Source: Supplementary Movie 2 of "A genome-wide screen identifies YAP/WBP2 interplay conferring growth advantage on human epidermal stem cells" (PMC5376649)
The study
The authors use genome-wide pooled RNA interference screens in primary human epidermal cells (normal human keratinocytes, NHKs) and a skin squamous carcinoma line to look for genes that affect clonal growth. Individual NHKs differ in how much they can proliferate.

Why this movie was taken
It is part of the basic description of the culture system, one of two movies showing kinds of colony that NHKs form. No knockdown or drug is mentioned for it. NHKs express RFP (red), which marks the keratinocytes; it is not described as an activity reporter. In the screen cultures described, NHKs are seeded at clonal density on a layer of growth-arrested 3T3-J2 mouse fibroblasts (feeder cells); the unlabelled cells here are presumably these. Single panel: transmitted-light image with red overlay. Printed clock from day 0, 0:00 to day 13, 18:00; 332 frames, so about 1 h apart (inferred). Scale bar 300 µm.

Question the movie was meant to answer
How do the RFP-labelled keratinocytes behave over about two weeks, in number, size, shape and position?

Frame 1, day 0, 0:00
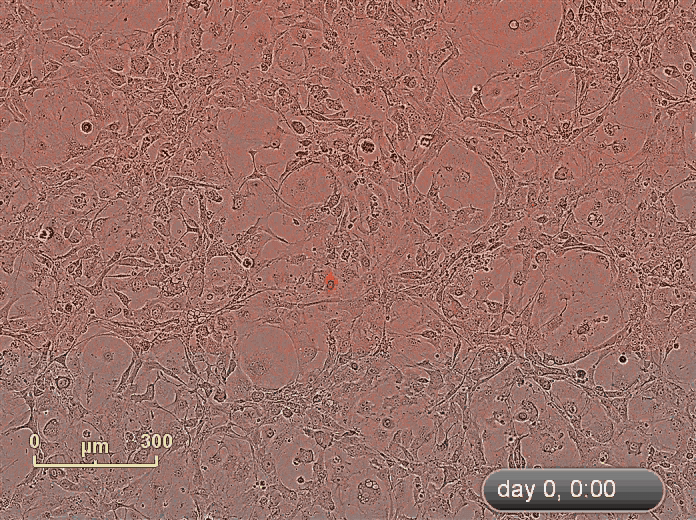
This culture tests what a single human epidermal keratinocyte can do when it has to found a colony alone. The keratinocyte carries RFP, which reports identity and not activity, and it sits in a layer of unlabelled cells, presumably growth-arrested 3T3-J2 mouse fibroblasts. In such co-cultures, feeders supply matrix and growth factors that keep keratinocytes proliferating, while being unable to divide and overgrow them. From other work, keratinocytes differ widely in growth potential: some found large colonies of small, tightly packed cells, while others divide a few times, then enlarge, flatten and differentiate. Following one labelled founder for two weeks should show which course its descendants take.

At the start, I can make out one clearly RFP-positive cell. Its compact body, about 20 µm across with a small labelled fringe, suggests that it has attached only recently or is not yet well spread. The feeders are already established and nearly confluent: spindle-shaped cells run between very broad, thin ones, some 150 µm or more across, a shape typical of cells that keep growing after division is blocked. A few round, dark cells are probably dying or loosely attached feeders. The diffuse RFP-channel haze is background, so it should not be counted as keratinocytes. Nothing yet reveals the founder's potential.

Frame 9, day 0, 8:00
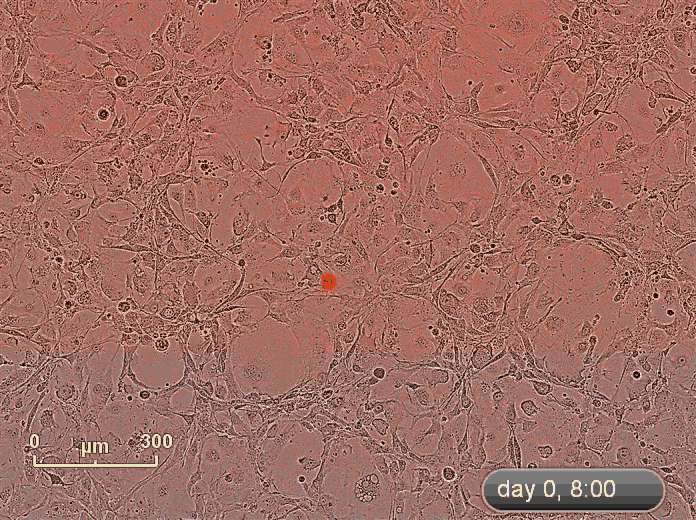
The founder keratinocyte is securing its attachment among the feeders, and it has not yet divided. It first stays compact and keeps changing outline, pulling into a dark, narrow body around 4:00. Between 5:00 and 8:00 it flattens into a smooth-edged disc nearly 40 µm across, with internal detail now visible and the dark rim of a thick cell gone. That favours spreading over rounding for mitosis, which should make a cell more compact. Underneath, integrin adhesions and an actin-driven lamella are probably pushing the edge outward evenly, perhaps through a gap between feeders. The cell stays within roughly 30 µm of its starting place, so it is reshaping more than travelling. Its larger RFP-positive area reflects this flattening and need not mean more reporter expression.

The feeders shift their processes and a few more round up, but the broad cells persist and the layer remains largely intact. Spreading shows the founder is viable, but not yet how far it can proliferate.

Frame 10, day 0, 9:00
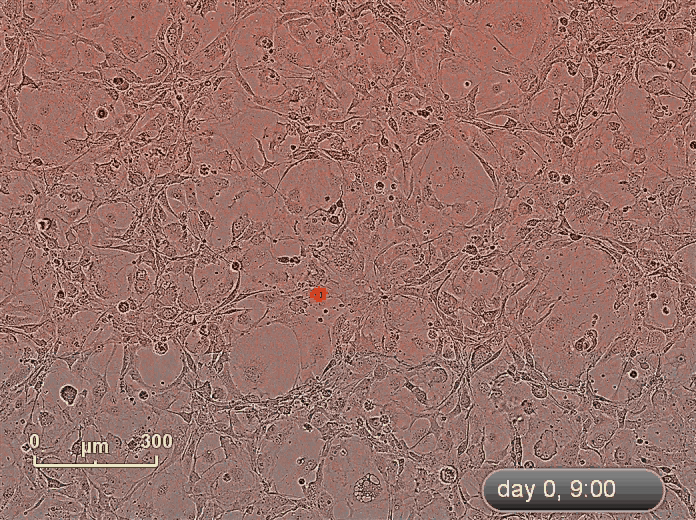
The founder keratinocyte has begun to travel. It has moved roughly 40 µm in an hour, about its own diameter, toward the edge of a very broad feeder. That feeder and other neighbouring landmarks hold their places, so active crawling is more likely than being dragged by a contracting layer. The smooth disc has become lobed, with a blunt extension on one side, as expected if the even lamella is breaking into local protrusions. Rac-driven actin assembly probably pushes these out while integrin adhesions are made in front and released behind. In other work, isolated keratinocytes crawl at tens of micrometres per hour, especially with EGF. My earlier view that the cell reshapes more than it travels applies only up to 8:00.

The founder remains a single RFP-positive body of similar size, so it has not divided. A few feeders have rounded or changed shape, but the layer still supports it. Motility alone does not reveal its growth potential.

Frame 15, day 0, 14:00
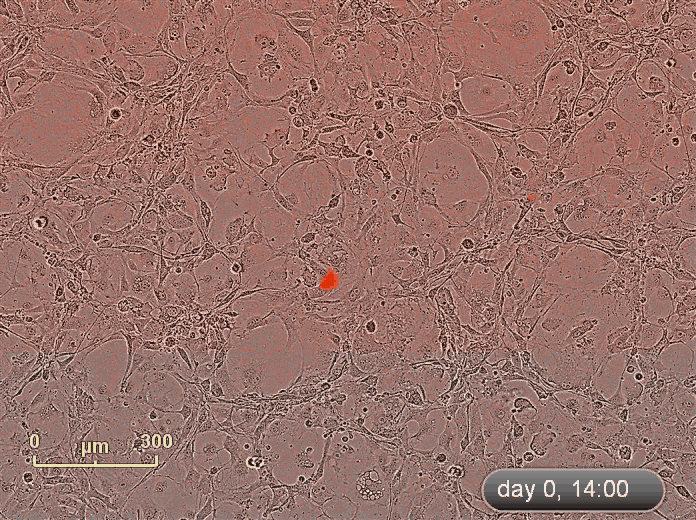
The founder keratinocyte is still single and crawls continually, but without holding a direction. It moves about 25 to 40 µm each hour and reverses between 10:00 and 12:00 before turning again. A path of roughly 150 µm therefore leaves it only about 45 µm from its 9:00 position. My earlier hint that it was heading toward a broad feeder does not hold.

Its outline changes with these turns: a rounded body at 10:00, smaller and angular by 12:00, broad and lobed at 13:00, then a wedge about 50 µm long at 14:00. Competing actin-driven protrusions probably take turns as the leading edge, with no stable gradient to favour one. Nearby feeders may also obstruct it, though contact cannot be resolved here.

Small RFP-channel specks away from the founder come and go, so they are not convincing as a second keratinocyte. The broad feeders largely hold their places while thinner neighbours rearrange, so the founder is moving within a stable layer.

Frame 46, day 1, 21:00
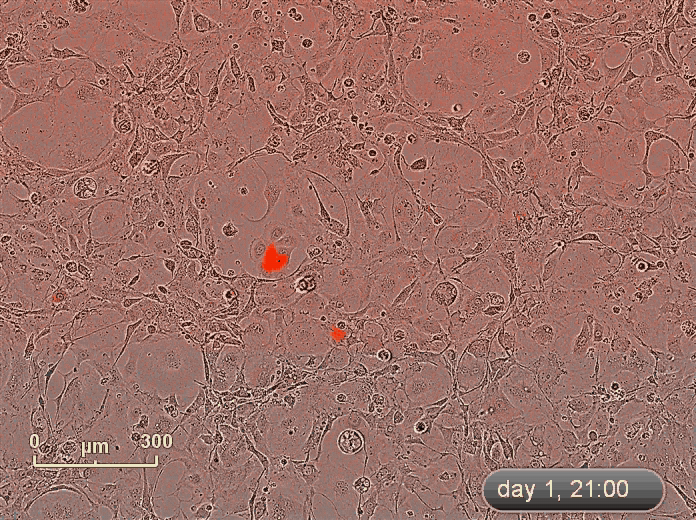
The founder keratinocyte grows or spreads markedly in its second day, but a productive division is still not clear. Its RFP-positive area doubles to about 3,200 µm² by 5:00 on day 1 and then fluctuates, ending as a notched patch about 65 to 70 µm across. This could be one lobed cell or two touching daughters, since the overlay hides any border. It crawls in hourly steps of up to about 45 µm, yet ends only about 145 µm away, in the margin of a smooth area that has appeared in the feeder layer. From 17:00 pale oval nuclei without RFP lie close around it there, so the smooth area is not simply a bare gap. They may belong to a multinucleate feeder or to thin keratinocytes with reporter too weak to see.

A second RFP-positive body appears faintly around 0:00, some 170 µm from the founder, then brightens and stays nearly still. Gradual brightening at that distance fits a separate keratinocyte with rising reporter better than a daughter, though debris remains possible. A third, clear from 5:00 and partly overlying a dark round body, wanders about 100 µm and fades by 20:00, so it may be a poorly attached or dying keratinocyte.

Several feeders have become round and vacuolated, suggesting stress. One overlaps the founder at 11:00 but lacks RFP, so it is unlikely to be the founder in mitosis.

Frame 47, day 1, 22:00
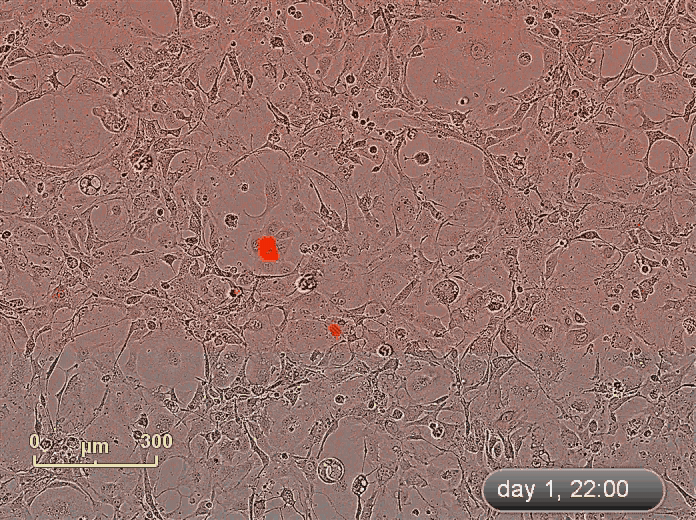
The founder keratinocyte has drawn in and moved about 25 µm further into the smooth area while neighbouring feeders held their places, so it is still crawling. Its notch has closed and its RFP-positive area is smaller, a compact block about 45 by 60 µm. One lobed cell retracting a protrusion as it moves would explain this most simply, though two touching daughters pressed together remain possible. No separate RFP-positive daughter has appeared.

The pale oval nuclei without RFP still flank the founder closely, and four or five are now distinct within a thin, scalloped border that they share with it. Such a border suggests several small, thin cells rather than one multinucleate feeder, so they may be keratinocytes lacking visible reporter, forming an island around the bright cell.

The second RFP-positive body moves only about 10 µm but changes from a jagged to an oval outline, weakly favouring a living cell over debris. Away from both, a large vacuolated round cell shifts roughly 85 µm, suggesting that it is dying and barely attached.

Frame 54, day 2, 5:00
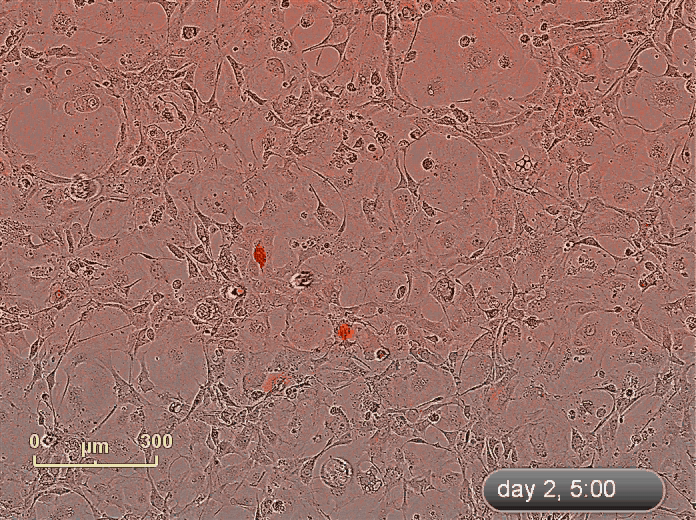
One of the founder keratinocyte's unlabelled neighbours divides, then the founder itself fails. At 0:00 on day 2 a flat cell touching the founder rounds up into a dense, dark body, and an hour later two pale nuclei lie side by side in its place, as expected of mitosis. Growth-arrested feeders should not divide, so the pale cells of this island are probably keratinocytes with very weak RFP.

The founder holds its spread form until about 3:00, then contracts abruptly to a ragged body by 4:00 and a spindle about 30 by 65 µm at 5:00, with about a third of its earlier RFP-positive area, while ending only about 25 µm away. Rapid release of adhesions and actomyosin shortening probably caused this. Its total RFP signal falls to roughly a quarter within the hour, while the second RFP-positive body stays bright. An hour is too short for ordinary RFP turnover, so leakage from a damaged cell is likelier than a change in overlay. No labelled daughter appears, so the founder itself has not visibly divided, and it could still recover.

The second body shifts about 25 µm, changes outline repeatedly and becomes larger and lobed, strengthening the case for a living keratinocyte. Fainter, spread RFP patches also appear elsewhere, one intermittently since 23:00. They might be weakly expressing keratinocytes, but are too unstable to count yet.

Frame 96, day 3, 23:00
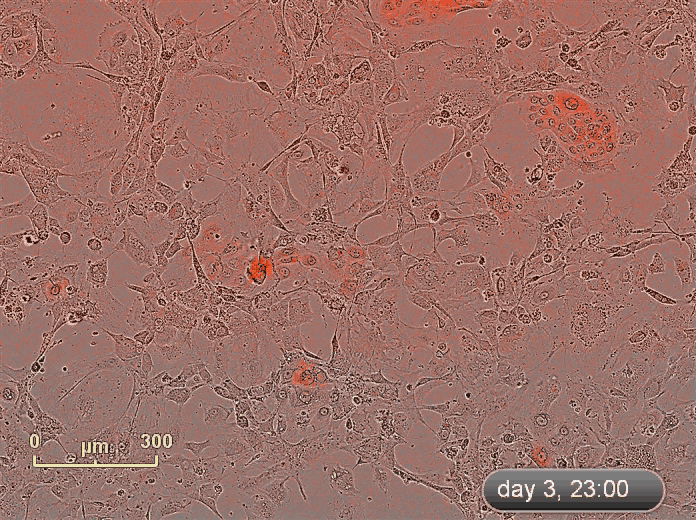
Dim keratinocytes are building colonies, while the cell I called the founder is lost. Its RFP disappears between 9:00 and 10:00 on day 2, leaving a dark, shrunken remnant beside its neighbours, so membrane rupture and death are likely. The second bright keratinocyte survives and travels about 250 µm to near that place, where it looks dark and ragged mainly because it overlaps a dark round body already there.

RFP patches that gradually emerge among feeders contain clustered nuclei by 5:00 on day 3. By 23:00 they form a compact oval of roughly 25 to 30 small cells, with another colony at the field's edge. A cell in the oval rounds into a dark body for a single frame at 7:00, and probably another at 17:00, as dividing cells would. A much larger, brightly labelled cell with a big nucleus, first seen just outside, lies in its margin by 19:00, so the group is probably not one clone. Five doublings in 42 hours are implausible too, so it probably began with several cells or earlier, with RFP too weak to see. Tight packing suggests cadherin junctions and proliferative cells; sharper focus may exaggerate its sudden clarity.

The smooth area's pale nuclei increase to about ten and now carry weak RFP, confirming keratinocytes. Elsewhere, one broad labelled cell stays apparently undivided, so growth already differs among neighbours.

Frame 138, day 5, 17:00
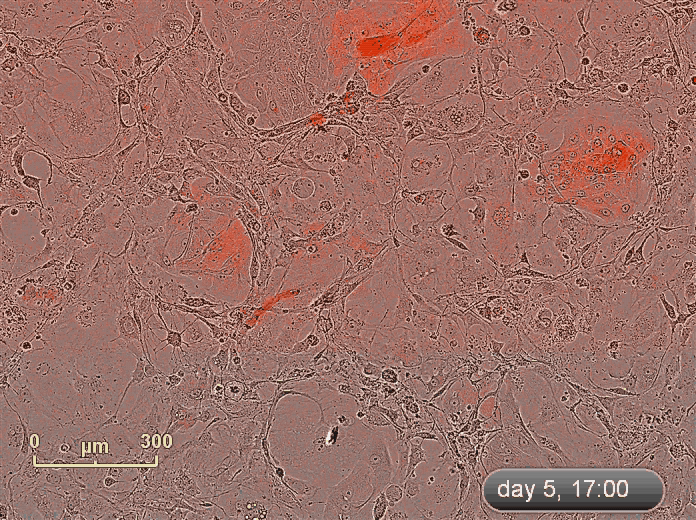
The keratinocyte colonies are now expanding more by cell enlargement than by division, although division has not stopped. In the compact colony two daughters are separating at 3:00 on day 4, with two nuclei there an hour later, and a rounded, RFP-dense cell at 11:00 is followed by a pair of nuclei. Yet over 42 hours the colony nearly doubles its area to about 265 by 255 µm while nuclei increase far less, perhaps to 35 or 40. I see no convincing division in it after 11:00 on day 4, though hourly frames can miss some. It is still rounded and well packed at 3:00 on day 5; by 17:00 nuclei are sparser and its margin is thin and irregular. Its large bright cell moves from the margin into the interior. The colony at the field's edge and the smooth-area group also become broad sheets with few nuclei. Declining proliferation with stronger spreading probably explains this, and it suggests early differentiation, though without a marker that is a guess. Feeders now lie in bands around several sheets, probably pushed aside.

The bright second keratinocyte apparently crawls about 140 µm by 6:00 on day 4, then wanders and repeatedly stretches and compacts without visibly dividing. The broad single cell travels away, shrinks, and is no longer detectable by 17:00, so it probably died or detached.

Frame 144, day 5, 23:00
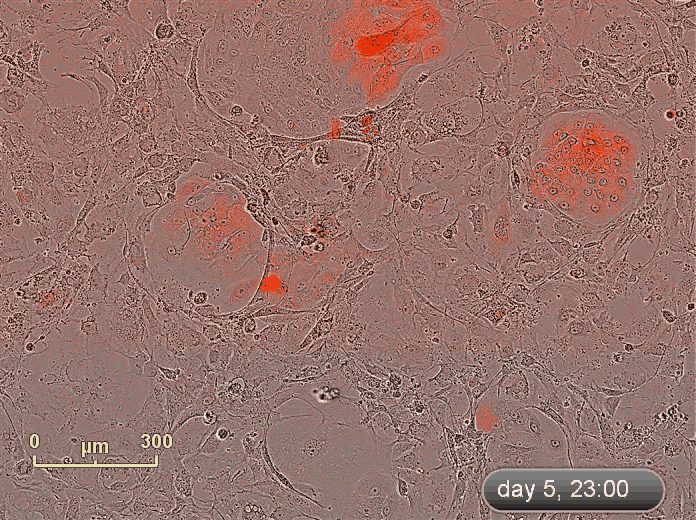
The keratinocyte groups are keeping their territories while the feeders between them are squeezed or pulled into strands. The feeder band beside the smooth-area group thins to a taut arc around a rounded sheet about 300 by 360 µm. Line tension in the feeders and outward spreading by keratinocytes could both produce this.

The compact colony barely grows but becomes nearly circular, mostly in the last hour, with 35 or so nuclei visible almost to its margin. Junction-coupled contraction could round it, but contrast and loose debris also change then, so refocusing or a medium change may contribute. My reading of thinning and early differentiation at 17:00 is therefore weakened.

The bright keratinocyte shortens from a spindle about 120 µm long to a compact block of 55 µm, shifting about 40 µm without dividing. Its stronger RFP fits thickening. Beside the field-edge colony, a close-nucleated sheet lacks clear RFP, so labelled area may undercount keratinocytes.

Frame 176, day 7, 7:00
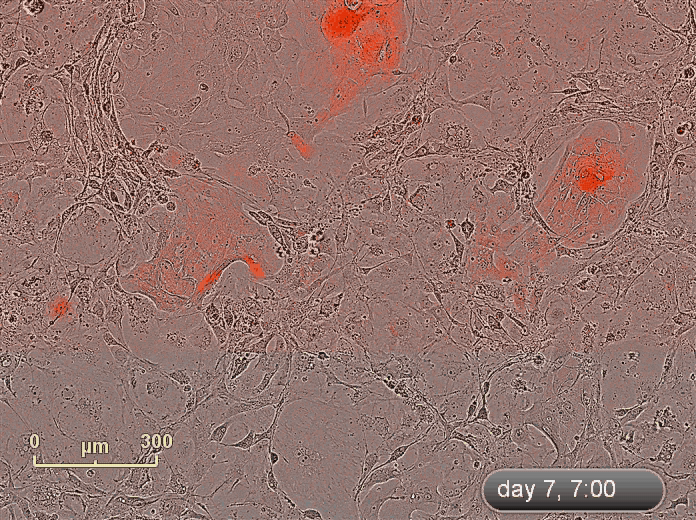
The keratinocyte groups are spreading and remodelling with little sign of population growth, and their territories are less fixed than I suggested. The compact colony lengthens to about 265 by 310 µm, but fewer nuclei are distinct. Its strongest RFP lies in a raised-looking body about 70 by 90 µm near the centre, which can be followed back to the large bright cell that lay in the margin on day 3. Stretched neighbours radiate from it inside a broad, faint margin. Contraction of this cell with flattening at the edge would explain the pattern and revive the case for early differentiation, still without a marker.

As the feeder arc beside the smooth-area group breaks and pulls back, that sheet changes from round to angular, with a concave edge. Actomyosin tension between anchored corners probably bows this edge inward. The bright keratinocyte joins the sheet by 4:00 on day 6 and stretches to about 140 µm. Its RFP lies in two bodies from 5:00 to 8:00, in one compact body from 10:00 to 14:00, and in two again from 15:00, ending about 120 µm apart. No mitosis is visible, and this back-and-forth fits one stretched cell with a faint, thin middle at least as well as two touching cells.

The close-nucleated, weakly labelled sheet advances where its feeder border opens, while feeders gather into parallel bundles along its far side.

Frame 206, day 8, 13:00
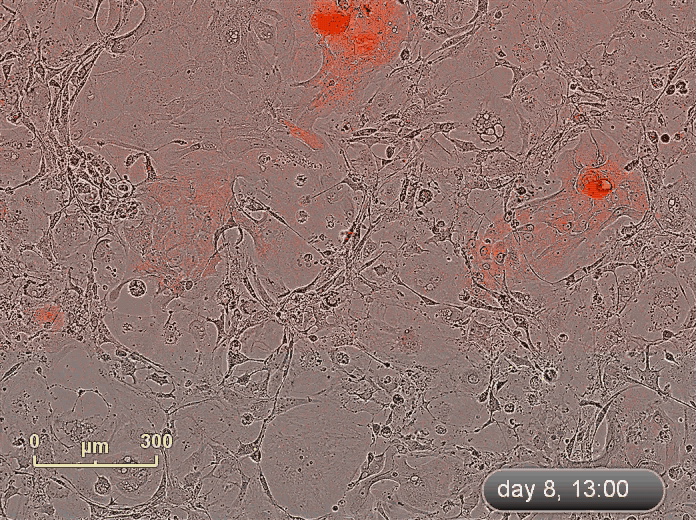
The keratinocyte groups are losing bright cells and cohesion rather than gaining numbers. In the smooth-area sheet, the two RFP-rich bodies flank the concave edge until 0:00 on day 8, then disappear in turn. One is gone by 1:00; the other condenses, becomes dark and shrinks to about 600 µm² by 2:00, and is gone by 3:00. The survivor's total RFP falls instead of rising, so one long cell did not simply pull into its other end. Two neighbouring cells dying or detaching within hours fits better, though a single cell breaking up remains possible. The edge keeps its dark arch and narrows, so tension does not depend on those bodies; feeders line up inside it.

The compact colony loses its oval outline after 17:00 and draws into an angular sheet about 430 µm long, merging with weakly labelled neighbours. Its large bright cell contracts to a round body about 60 µm across, with a ring that may be its nucleus or a raised edge, probably as its spread margin is pulled in.

The weakly labelled, close-nucleated sheet displaces its feeder bundle outward by tens of micrometres. More feeders are rounded or vacuolated, so the supporting layer is deteriorating, which probably loosens these borders.

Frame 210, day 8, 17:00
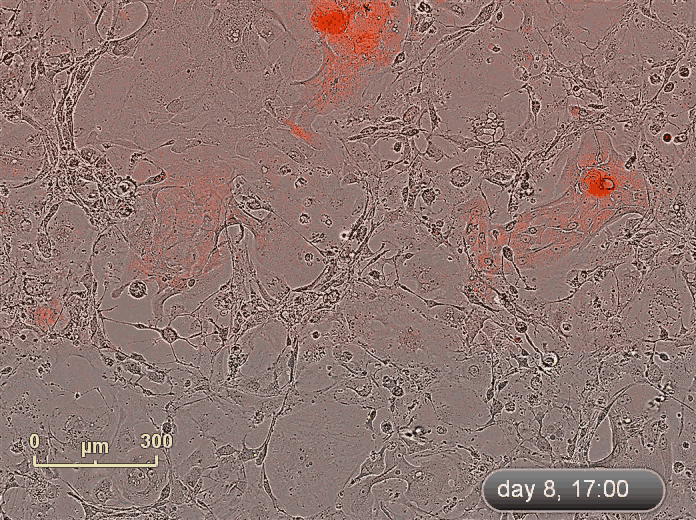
The compact keratinocyte colony is redistributing cells at its loose end, with no sign of growth. Away from its core, RFP-positive cells push out a tongue that advances about 60 µm, mostly by 15:00, while a notch opens between it and the main sheet. About five or six nuclei sit there throughout and none appears mitotic, so crawling and stretching explain the advance, probably with weakened cell-cell junctions in the notch. An unlabelled cell condenses beside the notch at 15:00, then lengthens into a spindle with a trailing process, perhaps a feeder that had been lying thinly over the sheet. The bright ringed core stays put, so contraction is not dragging the whole colony.

The dark arch bordering the smooth-area sheet also holds, suggesting that tension and adhesion balance there. A star-shaped cell, probably a feeder, reaches processes across the clear space beside that sheet. Another feeder changes from round to irregular as its vacuoles enlarge, probably by fusing, in keeping with the deterioration noted earlier.

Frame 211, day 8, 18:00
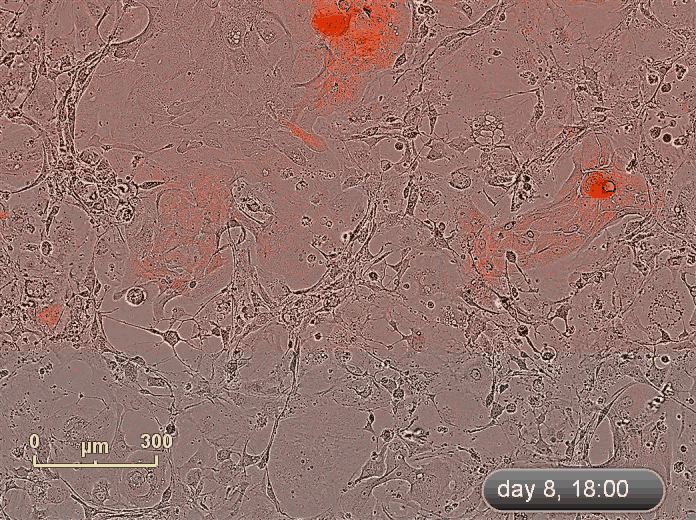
The keratinocyte sheets largely hold their positions this hour, with no mitosis or new growth visible. At the compact colony's loose end, the tongue stops advancing and its clearest nucleus stays within roughly 15 µm. The notch looks less distinct, but RFP-channel haze has also risen across the upper field, so I cannot say that junctions have resealed. The core and the spindle-shaped unlabelled cell beside the notch persist.

At the field-edge colony, the RFP-positive strip running toward an outlying spindle cell becomes fainter and shorter, while that cell lengthens somewhat. It may be crawling free as cell-cell contacts weaken, although a thin, dim connection could remain.

The feeder layer is still rearranging. Just beyond the compact colony, an angular cell with branching processes now occupies a place where no such body was distinct, probably a thin feeder contracting or a rounded one respreading. Stable sheets among restless feeders suggest that keratinocyte adhesion currently balances the surrounding tension.

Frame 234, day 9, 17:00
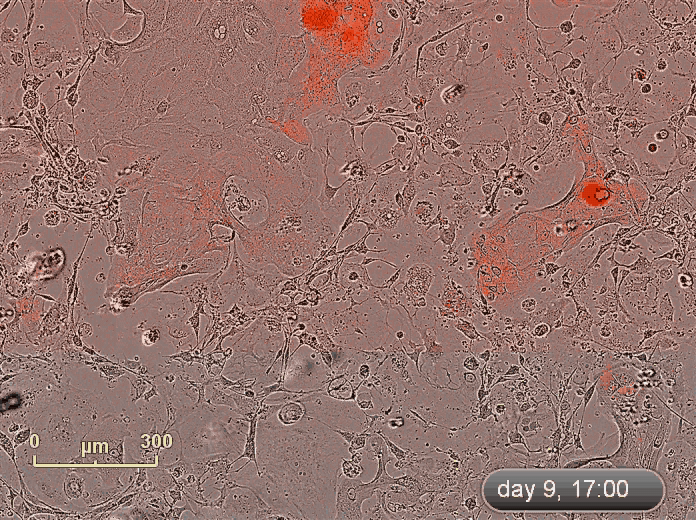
The compact keratinocyte colony is rearranging its margins instead of growing. At its loose end, the tongue stretches outward by 2:00, then the notch fills as neighbouring sheet cells spread beside it, leaving one broad, blunt lobe by 13:00. Cell-cell contacts there have probably re-formed or were never fully lost. A small RFP patch remains outside by 17:00, perhaps a shed cell. Beyond the ringed core, a broad flap thins to a waisted stalk, as expected if contractile tension narrows it while its tip stays anchored. No mitosis is visible.

At the field-edge colony, the strip again approaches the outlying cell, which has shortened to an oval, so my suggestion that it was crawling free is weakened.

In the smooth-area sheet, one corner draws out about 60 µm while feeders leave the arch. The star-shaped feeder disappears between 6:00 and 9:00, probably by rounding up. Refractile, floating debris also increases, so feeder support is thinning. Faint RFP appearing near a distant refractile cluster could be another keratinocyte or fluorescent debris.

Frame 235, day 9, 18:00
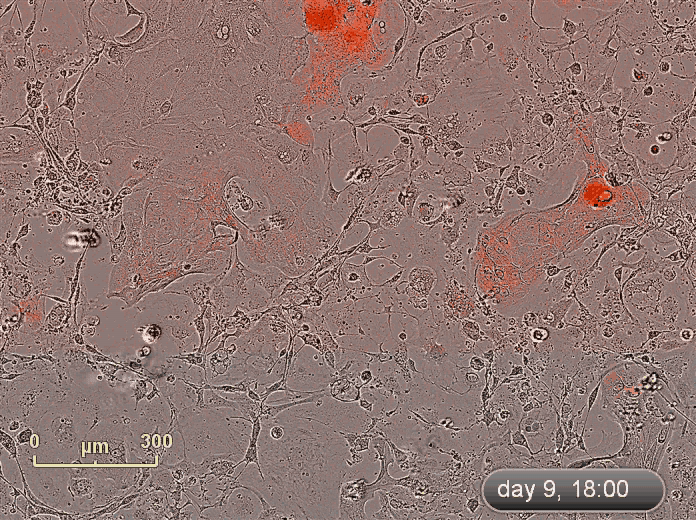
The keratinocyte sheets mostly hold their ground this hour, with no mitosis visible. In the smooth-area sheet, the refractile body covering the drawn-out corner has gone, exposing a thin, forked tip still continuous with the taut edge. That body was probably a loosely attached dying cell or debris, so it was not what anchored the corner. The concave edge hardly relaxes, as expected if adhesions at the tip still resist actomyosin tension.

At the field-edge colony, the outlying RFP-positive cell pulls in its pointed tail and becomes a compact oval, shifting only about 15 µm. It is probably releasing adhesions at that end, although this alone does not show that it is rejoining the strip.

The compact colony keeps its bright ringed core, narrow stalk and blunt lobe. Nuclei in the lobe are harder to see, but one frame cannot show cell loss. Refractile clumps shift or vanish across the culture, consistent with floating debris.

